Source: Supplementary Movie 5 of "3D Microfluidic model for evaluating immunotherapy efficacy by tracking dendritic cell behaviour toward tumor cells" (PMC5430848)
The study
The authors build a microfluidic chip in which a chamber of human dendritic cells connects through narrow channels to chambers of cancer cells in type I collagen gel, and film how the dendritic cells behave toward the cancer cells.

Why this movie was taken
It is a close view inside the tumor space. Green: IFN-DCs, dendritic cells made from human blood monocytes with IFN-α and GM-CSF, labelled with PKH-67. Red: SW620 colorectal cancer cells, labelled with PKH-26 and pre-treated for 48 h with romidepsin plus IFN-α (RI). Both dyes label whole cells and do not report activity. Left panel: xy view, with a white arrowhead marking the place to watch. Right panel: orthogonal yz view; its white box is not explained. Wide-field stacks of 100 planes, 1 µm apart; the movie legend says every 15 min, the Methods say every 5 min. No clock or scale bar is visible in the frames supplied; many frames are repeats.

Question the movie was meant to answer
How do dendritic cells move and behave around treated cancer cells, and what, if anything, happens between green and red objects near the arrowhead?

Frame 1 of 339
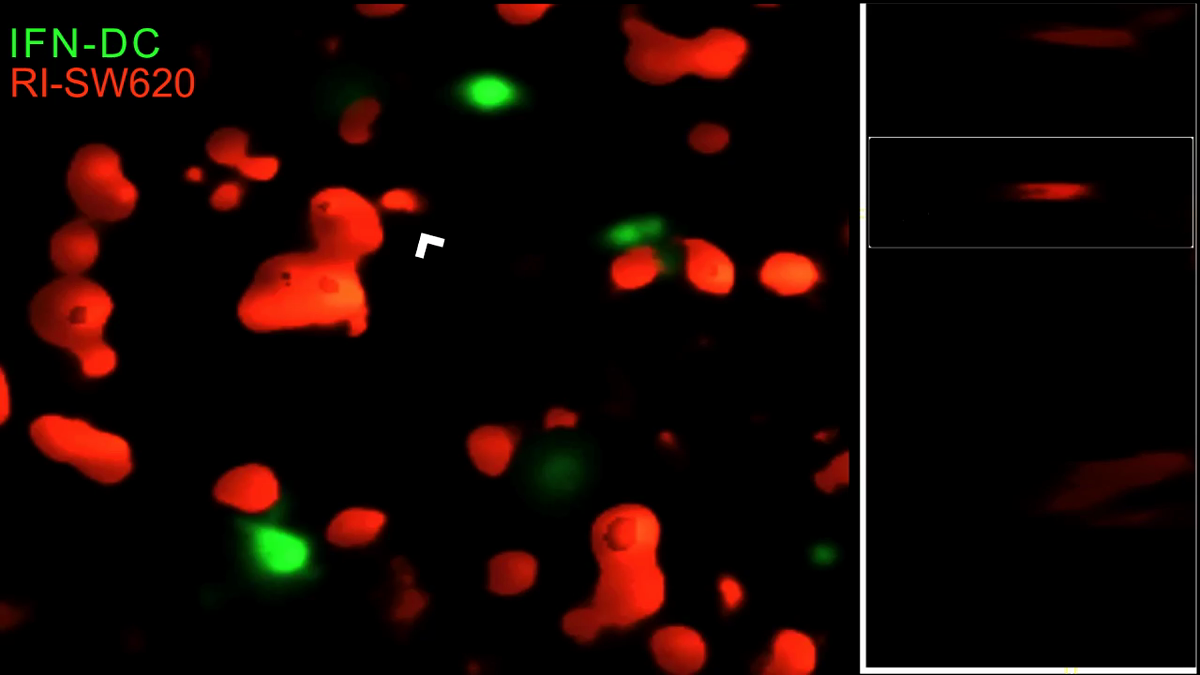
Human dendritic cells (IFN-DCs) share a collagen gel with colorectal cancer cells that romidepsin, a histone deacetylase inhibitor, and IFN-α have pushed toward death. In other work, dying tumor cells release chemoattractants and expose "eat-me" signals such as phosphatidylserine and calreticulin. Dendritic cells crawl to them, probe them and engulf pieces, whose antigens they can present to T cells. The experiment asks whether IFN-DCs search among treated SW620 cells, stay with them and take up material near the arrowhead.

At the start, the SW620 cells greatly outnumber the IFN-DCs and sit as rounded single cells, fused-looking clusters and small fragments. The fragments are probably apoptotic bodies or blebs, though some may be just the tips of cells lying mostly at another depth, and PKH-26 cannot tell live from dead. A few IFN-DCs are already among them: one stands alone, one lies against a tumor cell, and an elongated one borders a tumor-cell pair. A blurred one probably lies at another depth, so closeness in xy does not prove contact. By the arrowhead, a small SW620 body sits beside a large cluster with no IFN-DC next to it, and the yz section shows only tumor-cell signal. No uptake is visible there yet.

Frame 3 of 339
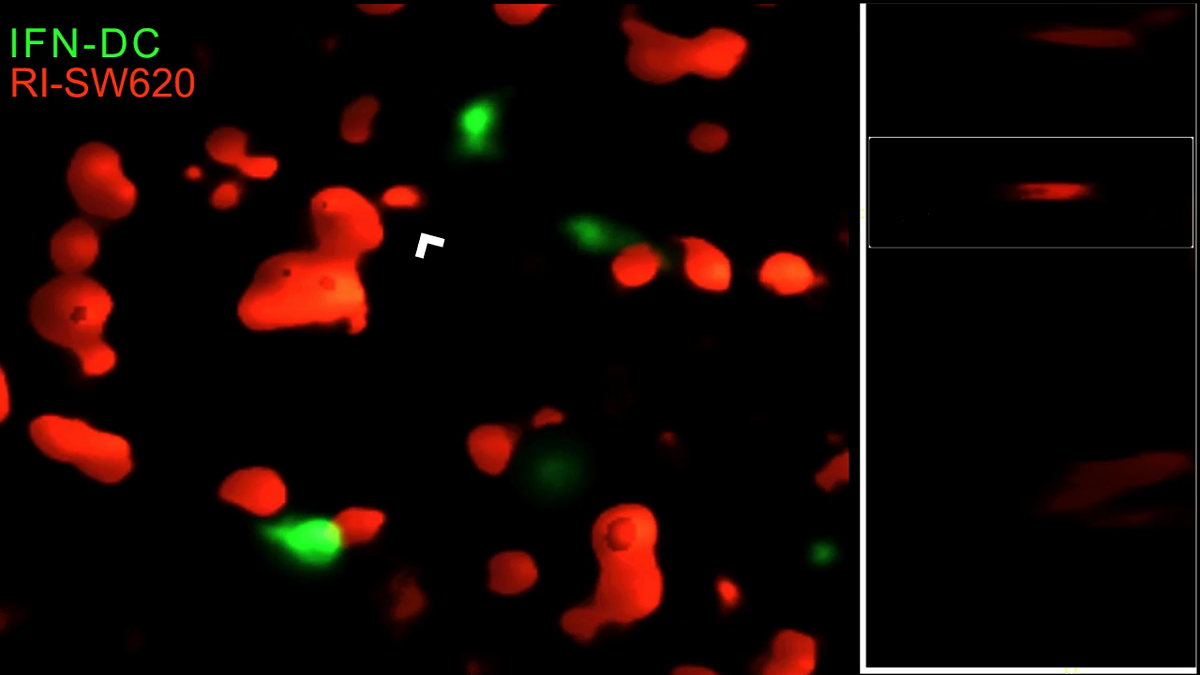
The IFN-DCs are the mobile partners here: they crawl and change shape while most SW620 cells stay almost in place. The brightest IFN-DC has moved off the side of one tumor cell and brought its broad end against a neighbour, drawing a tapered tail behind it. The lone IFN-DC has crawled a little over half its length toward the small SW620 body and turned from a flat oval into an upright, elongated body. The one beside the tumor pair has stretched outward, its trailing part still bordering a tumor cell. Such shapes fit amoeboid crawling, in which, in other dendritic cells in collagen, actin pushes the front forward and myosin contraction brings up the rear.

The mixed signal at the new meeting point suggests contact, but in wide-field images it could be overlap at different depths, so it is not evidence of uptake. One short move also cannot separate chemotaxis from random search. By the arrowhead, no IFN-DC has arrived and the yz section is unchanged.

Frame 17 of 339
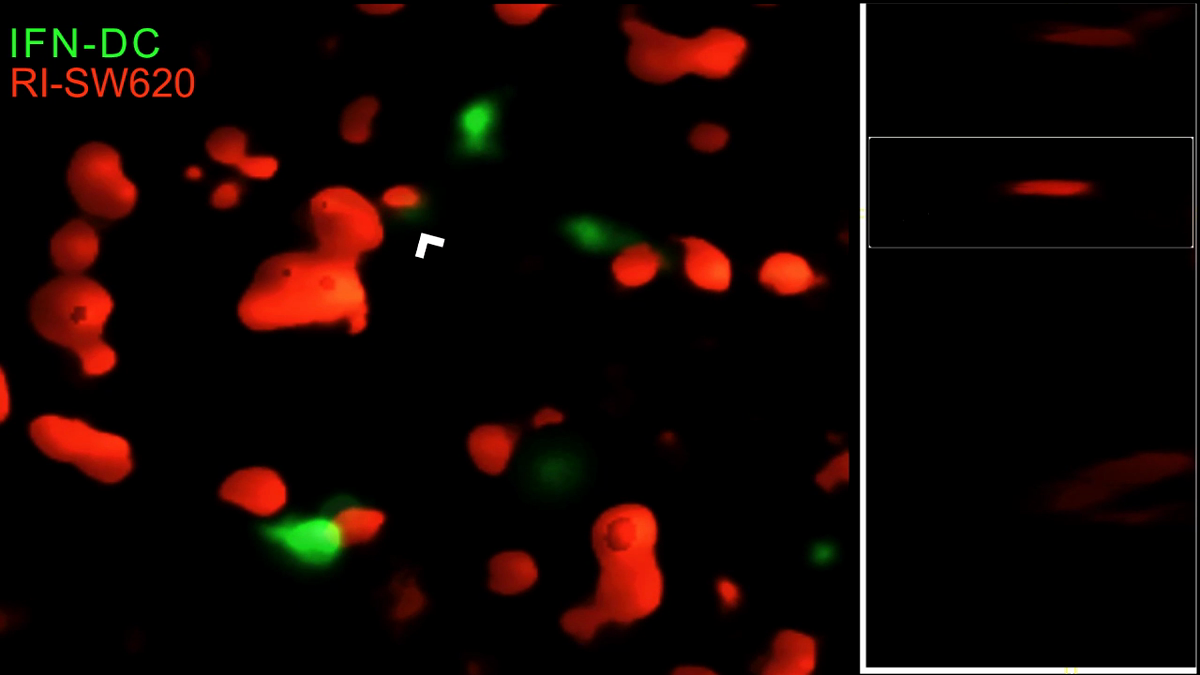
An IFN-DC is arriving at the small SW620 body by the arrowhead. Faint PKH-67 signal now borders its far side, away from the large cluster, and tints its edge where there was none before. A second faint, rounded patch has appeared beside the tumor cell touched by the brightest IFN-DC. Every other cell holds exactly its position and shape, and both patches appear together at a small fraction of normal strength, so they are most likely the next time point starting to blend in, not dim cells at another depth. The lone IFN-DC is the nearest candidate for the arrival, though this frame cannot identify it; the second patch is probably the brightest cell's next position.

The stillness of the other cells comes from the repeated image, so it does not show that the IFN-DCs have paused. The boxed yz section shows a smoother tumor-cell profile but no PKH-67 signal, so contact in depth and uptake remain unproven.

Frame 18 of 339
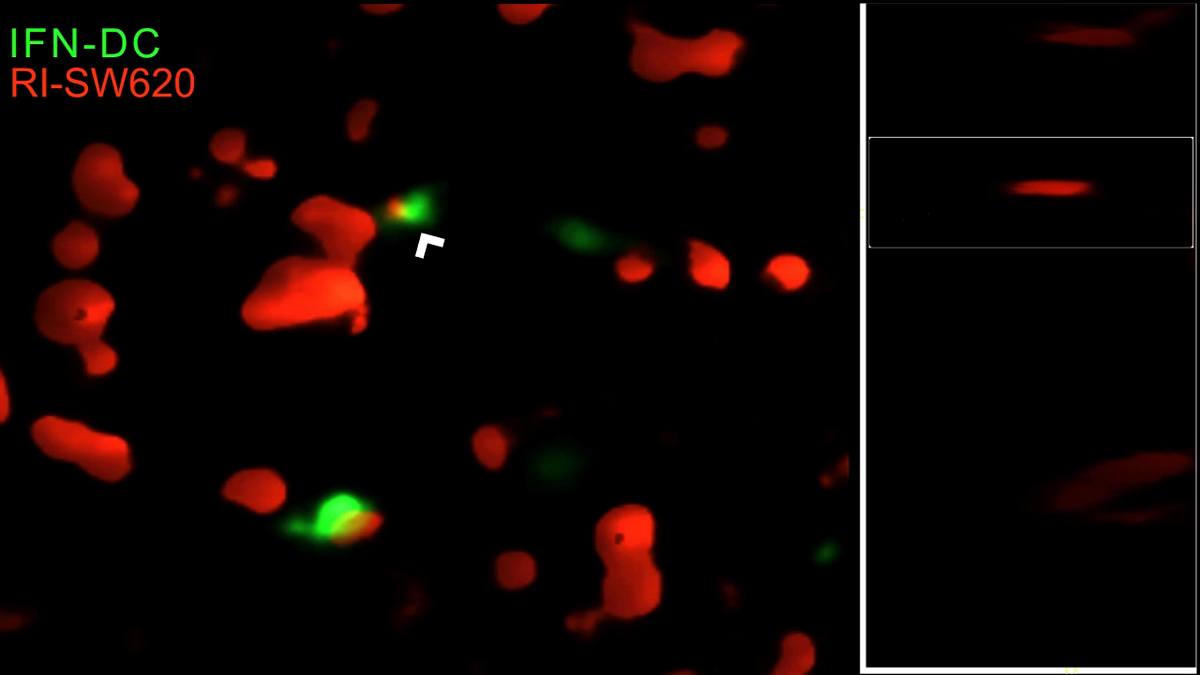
The lone IFN-DC has probably crawled to the small SW620 body by the arrowhead. Its former place is empty, and a bright, compact PKH-67 cell now presses against the body's outer side, about two cell lengths away. This is its longest step so far.

The brightest IFN-DC has also advanced, rounding up over its tumor cell while a thin tail trails behind. Going from stretched to rounded at a target suggests a crawling cell stopping to probe, perhaps drawn by signals from dying cells, though two encounters cannot exclude chance.

Mixed signal covers much of that tumor cell and the near edge of the small body. The body looks about half its former size, but SW620 cells that no IFN-DC is touching also shrink and dim, so a general loss of PKH-26 signal or focus explains much of this and it is not evidence of ingestion. The yz section still shows no PKH-67, so contact is likely but uptake remains unproven.

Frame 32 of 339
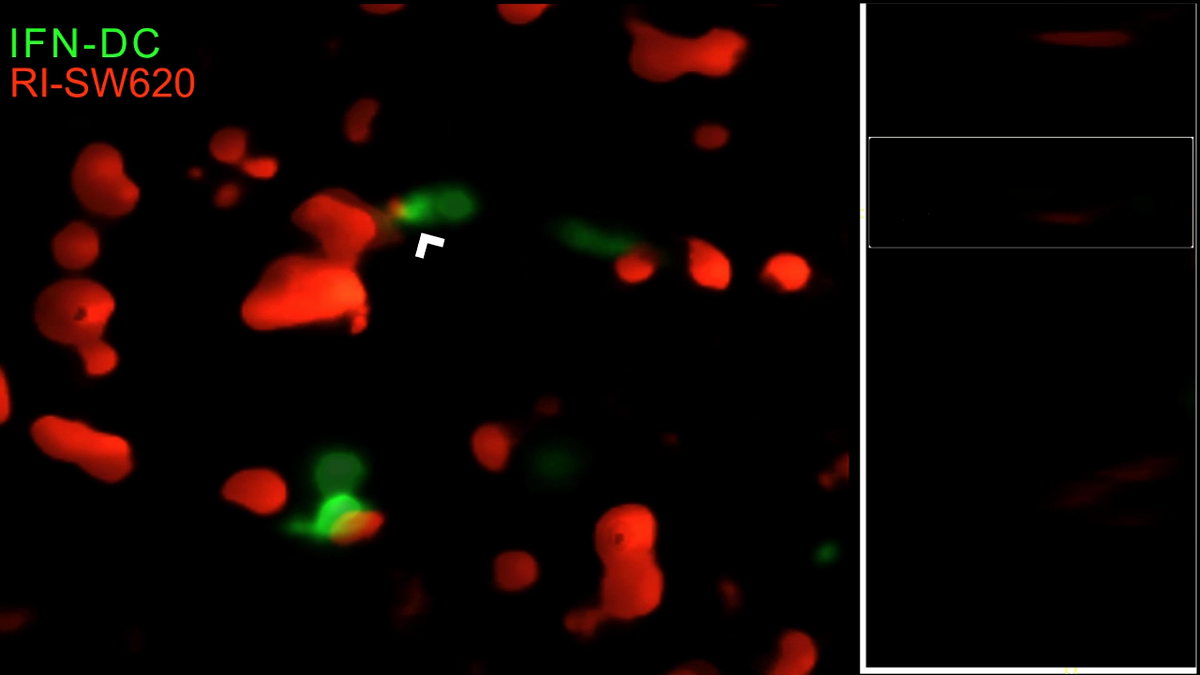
The IFN-DC by the arrowhead has most likely made true contact with the small SW620 body. Partway through this interval the boxed yz section caught up with the xy view: PKH-67 appeared at the body's own level and met PKH-26 across a narrow mixed band, with the PKH-26 remnant inside the depth span of the PKH-67. That weakens the idea of two cells stacked at different depths and fits membrane pressed against, or partly wrapping, the target. Axial blur could make the same picture, and other tumor material in the section dims even more, so the weak remnant does not prove uptake.

The section changes about every 10 frames and the xy view every 15, so it has now moved on to a later moment. There PKH-67 has left the plane and the body's level holds no PKH-26 at any depth; only a faint trace remains at the level of the large cluster. In xy, both engaged IFN-DCs show a fainter, rounded patch on the side away from their targets, the same later moment blending in, so they are starting to pull back.

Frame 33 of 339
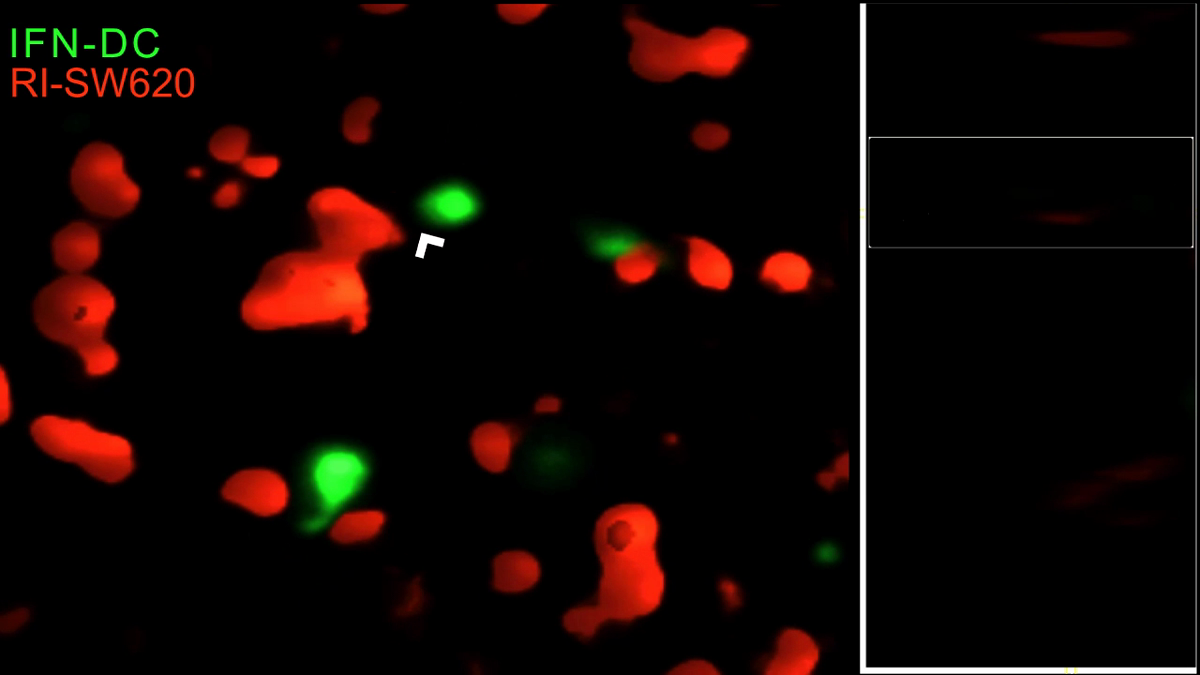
Both engaged IFN-DCs have let go or backed off. The brightest has drawn its cell body away from the tumor cell, leaving only a narrow tail near it, as when a crawling cell leads with its body and retracts its rear last. That tumor cell is still there with no mixed signal, so the earlier overlap was reversible probing or stacking in depth rather than whole-cell uptake; nibbling of small pieces cannot be excluded.

By the arrowhead, the IFN-DC has moved about half a cell length outward and rounded up, while the small SW620 body is no longer separate and the cluster has a pointed tip close to where it lay. The yz section, already at this moment, shows no PKH-26 at the body's former level at any depth, so a simple change of focus is an unlikely cause. The body may have joined the cluster, moved out of that slice, or been engulfed. No PKH-26 shows inside the IFN-DC, where a compact fragment with about a tenth of the body's last signal should be visible in this plane, so uptake remains unproven.

The third IFN-DC has shortened against its tumor cell, apparently still engaged.

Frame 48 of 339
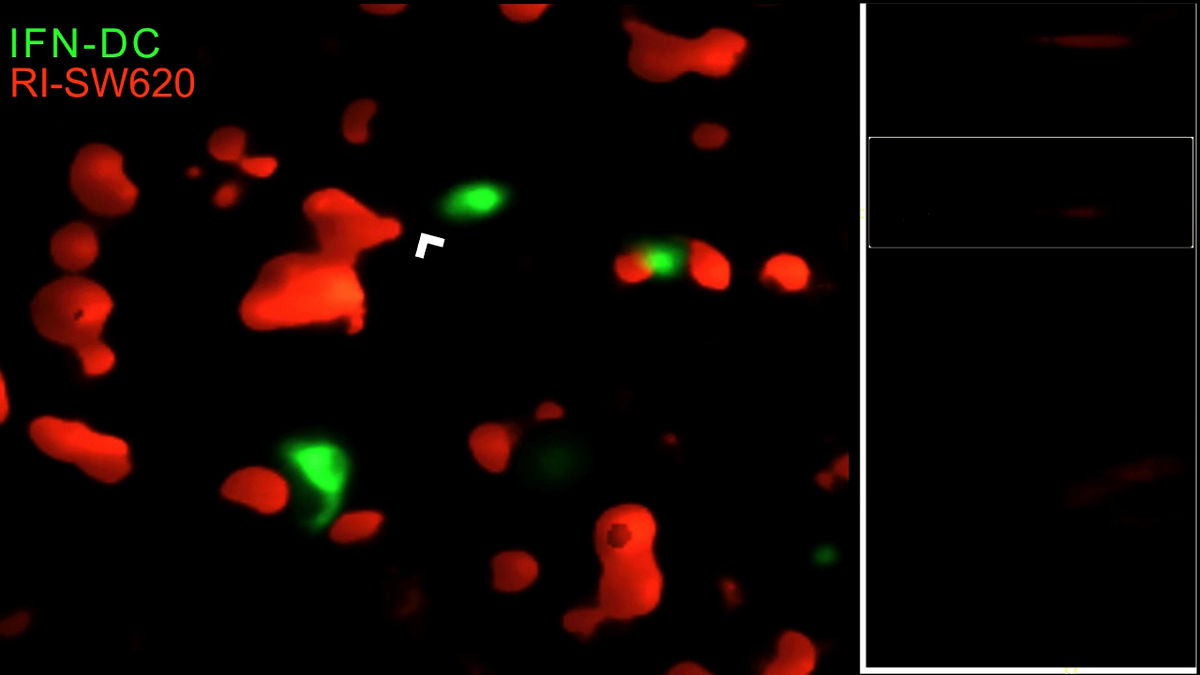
The IFN-DC by the arrowhead keeps leaving: it has moved roughly half a cell length farther from the cluster and stretched along that path, as a crawling cell does once it polarizes away from a target. The cluster's pointed tip has become a small rounded knob. It could be the small SW620 body stuck to the cluster, but a bleb or protrusion of the cluster itself would look the same, so the body's fate stays open. The departing IFN-DC shows no PKH-26, though fragments too dim to see or outside this plane remain possible. The yz section shows only a faint PKH-26 trace near the knob's level and no PKH-67, as expected once the IFN-DC has left that slice.

The third IFN-DC has swung from the outer side of its tumor cell into the gap between the pair, becoming compact and bright. It probably squeezed around or over that cell, and mixed signal now marks their overlap, so it is still searching the same neighbours. The brightest IFN-DC has spread a broad, angular front beside the other tumor cell while its curved tail stays near the one it left, consistent with probing in a new direction.

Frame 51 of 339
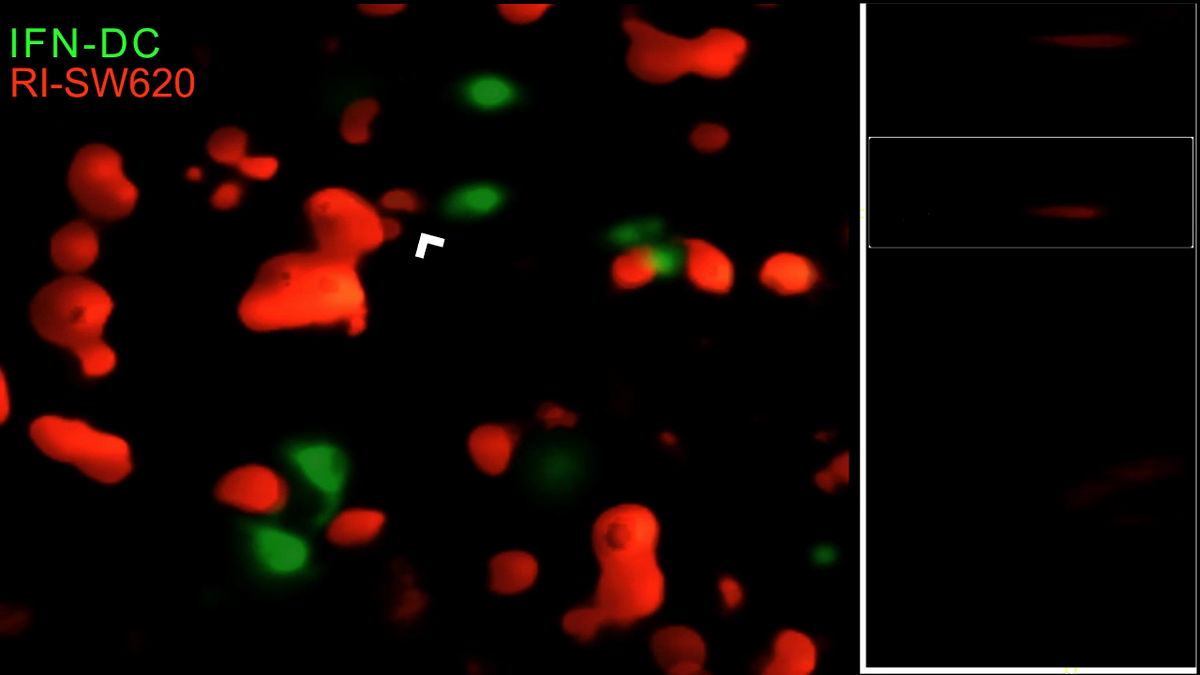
The three active IFN-DCs have not all jumped or divided: the recording is returning to its opening. Each now shows as two half-bright PKH-67 bodies, one at its latest position and one exactly where it stood at frame 1, so the last and first time points are being blended. The last arrangement is therefore the one to read: the arrowhead IFN-DC lies clear of the cluster without visible PKH-26, the brightest spreads its front between two tumor cells, and the third sits in the gap of its pair.

The small SW620 body also reappears half-bright beside a fading knob, but it belongs to the opening image, so its return does not argue against engulfment. The boxed yz section gains PKH-26 near the knob's level and no PKH-67. It changes faster than the xy view and is probably already at a later moment, so this may be tumor material moving into that slice after the IFN-DC has gone, not a sign of uptake.

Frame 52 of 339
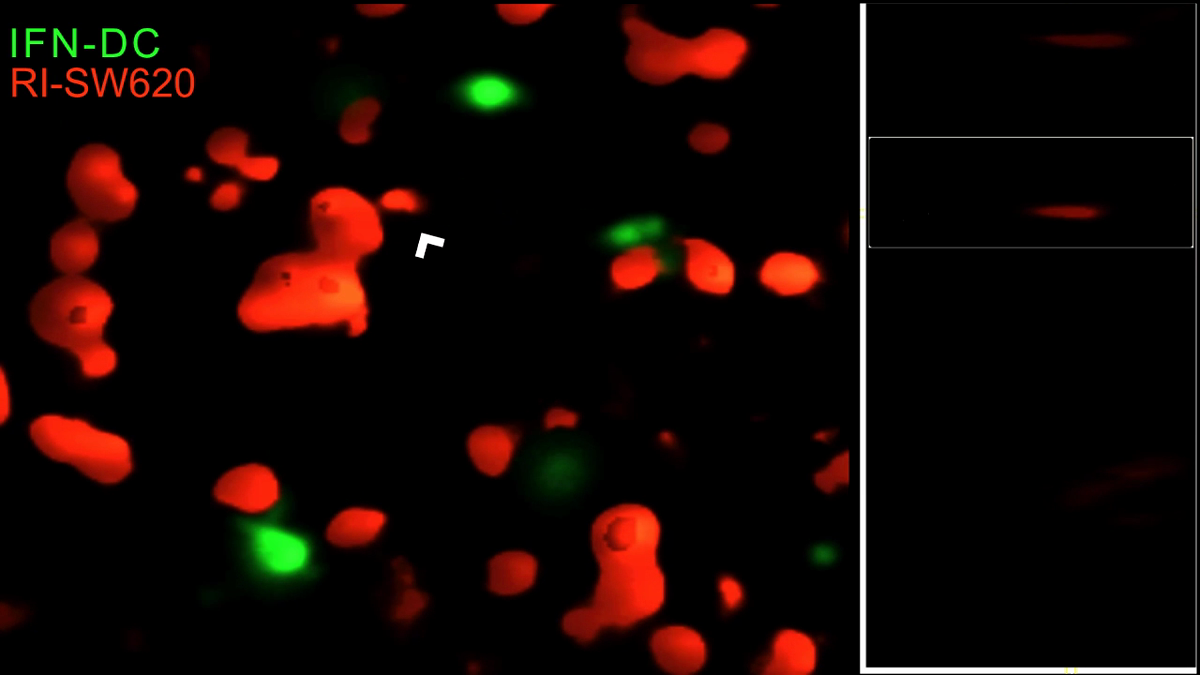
The IFN-DCs are back at their starting places because the sequence has restarted, not because they moved. Every IFN-DC and SW620 cell matches the opening: the lone IFN-DC stands apart, the brightest lies beside its first tumor cell, and the third lies over the outer edge of its tumor cell with a dim strand in the gap. Those strands are probably rear ends or protrusions that keep a cell in touch with a target. The small SW620 body by the arrowhead is whole only because this is the moment before the encounter, so it says nothing about what the visit did to it.

The yz section has not restarted with it. Its box now holds about three times more PKH-26 than during the previous xy time point, at the level of the cluster's knob, while other tumor material in the section does not brighten. The knob, or something attached to it, has probably pushed further into that slice after the IFN-DC left. No PKH-67 accompanies it, so it shows neither contact nor uptake.

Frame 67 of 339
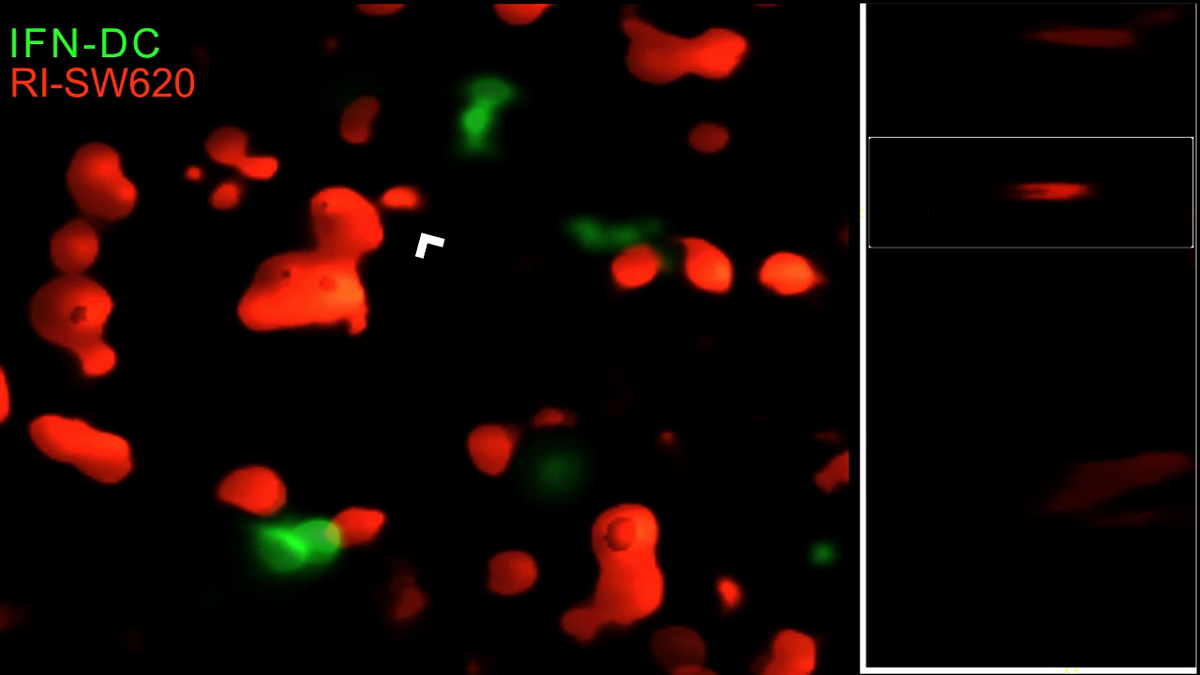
The IFN-DCs replay their first step of searching. Their doubled, half-bright shapes lie between the arrangements of frames 1 and 3, so this is the same movement shown again and not a return visit. The brightest swings its body from beside one tumor cell onto the second, where PKH-67/PKH-26 overlap marks their first meeting, though overlap in depth remains possible. The lone IFN-DC, still before its encounter, elongates and moves a little toward the small SW620 body while staying well short of it. That could be attraction or a chance turn. The third stretches away from its tumor cell, toward the large cluster, with its rear still near the old target.

Such elongation with the rear left behind is what a polarizing amoeboid cell would show. By the arrowhead, the small SW620 body is intact because no IFN-DC has reached it yet. The yz section has also gone back to its opening PKH-26 profile, so it shows neither contact nor uptake.

